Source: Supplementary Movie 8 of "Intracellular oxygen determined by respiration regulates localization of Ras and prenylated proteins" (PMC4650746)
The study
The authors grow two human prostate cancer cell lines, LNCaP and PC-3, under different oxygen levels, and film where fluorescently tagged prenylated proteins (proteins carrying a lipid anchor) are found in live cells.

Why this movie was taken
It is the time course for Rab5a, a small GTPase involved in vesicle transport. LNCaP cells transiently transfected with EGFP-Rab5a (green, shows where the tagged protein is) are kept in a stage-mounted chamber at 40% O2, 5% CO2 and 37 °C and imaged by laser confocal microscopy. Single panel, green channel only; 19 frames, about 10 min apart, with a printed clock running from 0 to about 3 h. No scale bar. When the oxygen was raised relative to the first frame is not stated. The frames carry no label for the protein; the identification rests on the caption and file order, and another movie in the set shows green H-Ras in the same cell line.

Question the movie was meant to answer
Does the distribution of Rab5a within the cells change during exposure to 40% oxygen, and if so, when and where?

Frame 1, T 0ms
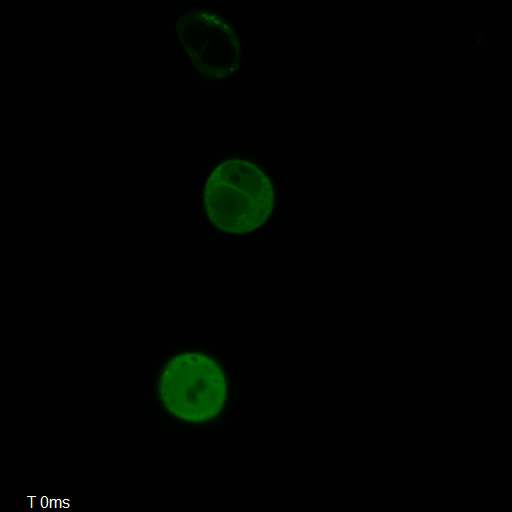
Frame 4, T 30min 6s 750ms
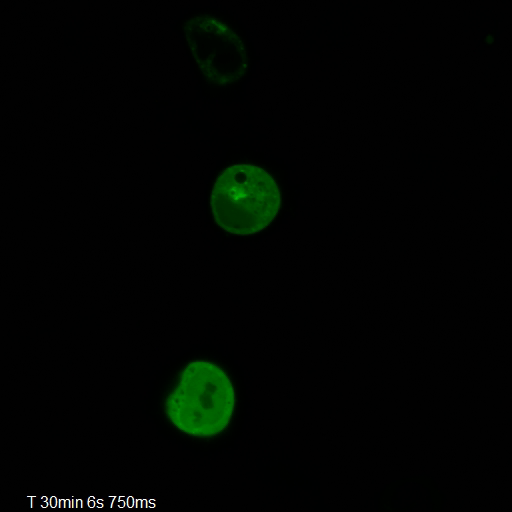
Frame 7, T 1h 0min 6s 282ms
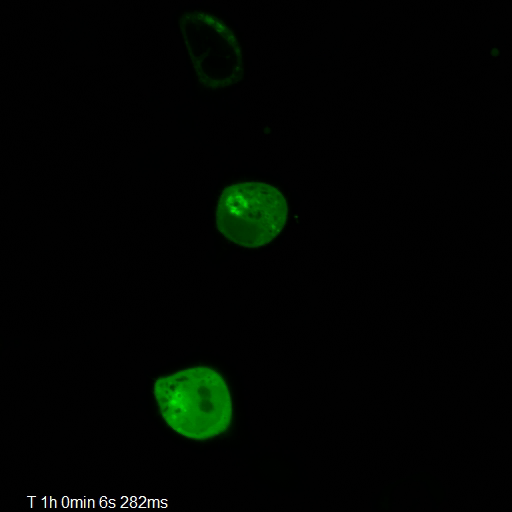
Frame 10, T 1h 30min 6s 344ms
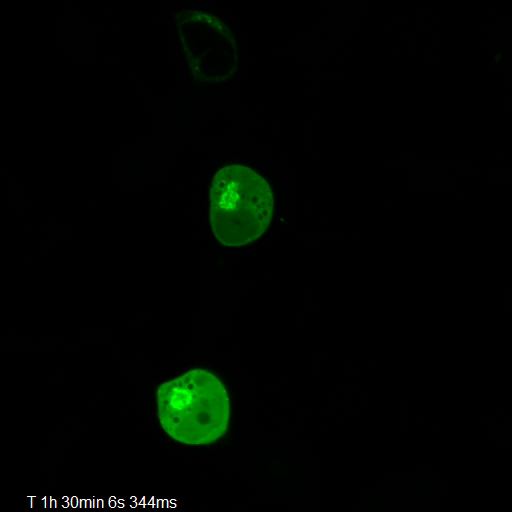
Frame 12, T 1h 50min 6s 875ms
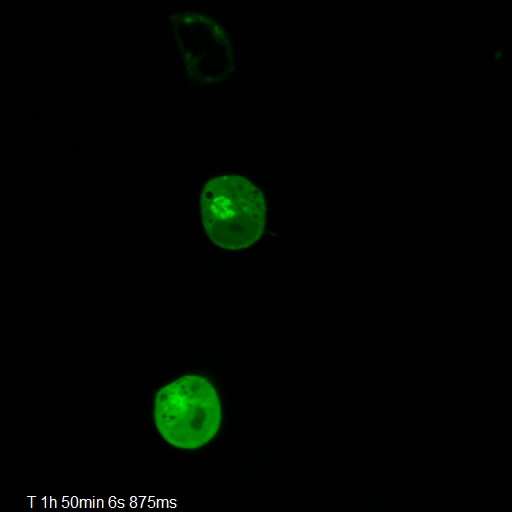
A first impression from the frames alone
Rab5a gathers beside the nucleus in two cells, staggered in time, with no loss from the cytosol. Seen: a focus forms in the middle cell from about 10 min and is clear by 30 min. One forms in the brightest cell at 40 min. Both grow into looped or granular bodies by 1 h 30 min while the diffuse Rab5a also brightens. Known: Rab5a needs prenylation and GTP loading to stay on endosomes, and oxidative stress in other cells tends to release Rab5. Inference: a membrane pool built while the soluble pool rises suggests newly competent (prenylated or activated) Rab5a, or inward collection of endosomes, rather than simple cytosol-to-membrane transfer. The stagger argues against one instantaneous switch common to all cells. The link to oxygen is untested.

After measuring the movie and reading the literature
Rab5a gathers by the nucleus while everything brightens
In two of the three cells filmed at 40% oxygen, tagged Rab5a comes to form a bright clump beside the nucleus while the rest of those cells, nucleus included, also brightens; the clump is the paper's own reported result, and the movie cannot say that oxygen caused it.

Nothing here tests cause: there is no constant-oxygen film, z-stack, expression reference or Rab5a prenylation assay.

Rab5a sits on early endosomes when prenylated and active; surplus stays soluble (established knowledge). The movie asks whether 40% oxygen shifts it from soluble to membrane.

The focus is real in 2 of 3 cells. In the middle cell it grows from 5 to 464 px in 40 min and reaches 2.8x cytosol; in the brightest cell it is first seen at 40 min. The result holds at three thresholds. The cytosol does not pay for it: over 3 h cytosol rises 1.8x in both, nucleus 2.2x and 1.7x. Background and the dim cell do not rise, so this is not a gain change.

Two parts of the first reading need correction. The stagger cannot be trusted: the brightest cell's nucleus fills much of the early section, and its focus vanishes at frames 6 and 13 and returns within one frame, so it moves in and out of the plane. In the middle cell, sections with similar nuclear share still show 2-3 fold growth, so some assembly or loading is genuine in that one cell. Second, 'newly competent Rab5a' is not needed: most added protein is diffuse and also nuclear, the mark of more soluble protein.

The dim cell has endosomal Rab5a at time zero, an almost black nucleus (nucleus/cytosol 0.15, against 0.67 and 1.0) and gains no focus. Across these three cells, diffuse share follows brightness. In movie 6, one H-Ras cell, diffuse signal rises 5.9x and the bright interior does not outpace it (2.6 to 2.2).

I favour accumulating transient expression loading an endosome cluster, with focal movement shaping onset (about 50%, inferred). Against it: the middle cell's focus share rises from 0 to 0.10 while total rises only 1.4x; the authors' western reports unchanged EGFP-H-Ras; and the brightest cell's share ends at 0.02. Oxygen-driven prenylation remains possible (about 15%).

The paper reports the focus as rapid, within 30 min, and Fig. 5g prints the middle cell. It does not discuss Rab5a's cytosolic and nuclear rise; for H-Ras it calls the cytosolic rise bleed-through, which fits poorly with a nuclear rise away from the focus. Fig. S2B and Fig. 7 draw an emptied cytosol, not seen here. Elsewhere, hypoxia activates Rab5 and sends it outward, and mitochondrial ROS gathers Rab5 endosomes by the nucleus.

The finding is the paper's own; its use is as a caution. Decisive test: z-stacks at constant 20% oxygen with a co-expressed soluble red protein.

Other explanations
1. Oxygen-driven prenylation and membrane capture (authors), about 15% as main cause. For: early rise of focus share in 1 cell; stills at 20% and 40% O2 (Fig. 5d-f). Against: 1 of 3 cells in the same dish has endosomal Rab5a at time zero and gains none; soluble and nuclear Rab5a rises in 2 of 2 responding cells. Untested: no prenylation assay, no constant-oxygen film.
2. Focal drift or reshaping revealing a body already there, about 20% as main cause; certainly contributing in the brightest cell (focus lost at frames 6 and 13, regained at 7 and 14). Against as the whole: 2-3 fold growth at similar nuclear share in the middle cell, and the total rise.
3. Inward collection of endosomes through stress, light or ROS, about 10%. For: vacuoles appear and cells reshape; ROS from failing mitochondria clusters Rab5 endosomes near nuclei in other cells (PMC12521748). Against: peripheral puncta look too weak to supply the focus (by eye, not measured); does not explain the total rise. Untested: no light control.
4. Gain or laser ramp: rejected (dim cell and background do not rise).
Remaining 5%: other. The first reader's stagger argument is weak, because onset in the brightest cell may be hidden by the plane.

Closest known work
Nearest: PMC4650746 (opened; source paper): same focus, same cell, same movie. Left over: the Rab5a soluble and nuclear rise, the unresponsive dim cell and the plane problem, which are cautions rather than new biology.
PMC5045416 (passages read): hypoxia raises Rab5-GTP and moves Rab5 to the periphery in A549; total Rab5 unchanged. Also oxygen and Rab5 location, but low oxygen, 24 h, activation not prenylation.
PMC12521748 (passages read): mitochondrial dysfunction clusters Rab5 endosomes by the nucleus through ROS and microtubules; same end picture, different trigger, MEFs.
PMC2821916 (passages read): rising Rabex-5/Rabaptin-5 raises Rab5-GTP and enlarges GFP-Rab5 endosomes over hours; raises the GEF, not Rab5.
PMC4402611 (opening read): overexpression causes mislocalisation and variable expression; general, not shown there for Rab5.
PMC3673817 (abstract only): EEA1-ubiquitin chimera makes giant endosomes abutting the nucleus.
No paper found in eight searches' worth of titles filming EGFP-Rab5a rising at constant oxygen; the search covers titles and abstracts only.

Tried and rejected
Rejected: global gain or laser ramp; saturation as cause (none before frame 10); pure refocusing for the middle cell (matched nuclear shares); threshold or ROI choice. Bleed-through as the cause of the diffuse rise: unlikely, since nucleus away from the focus rises in 2 of 2 cells.
Against my reading: middle-cell focus share outruns total in the first 40 min; the authors' H-Ras western; a plateau in only 1 of 2 cells; the dim cell falls 22% in total.
Spearman focus area against nuclear share: -0.43 (p=0.06) middle, -0.67 (p=0.002) brightest over all frames; from frame 5, 0.05 and -0.34, not significant. The movie 6 rim/diffuse measure (3.8 to 0.6) is not used because its mask changes with brightness.

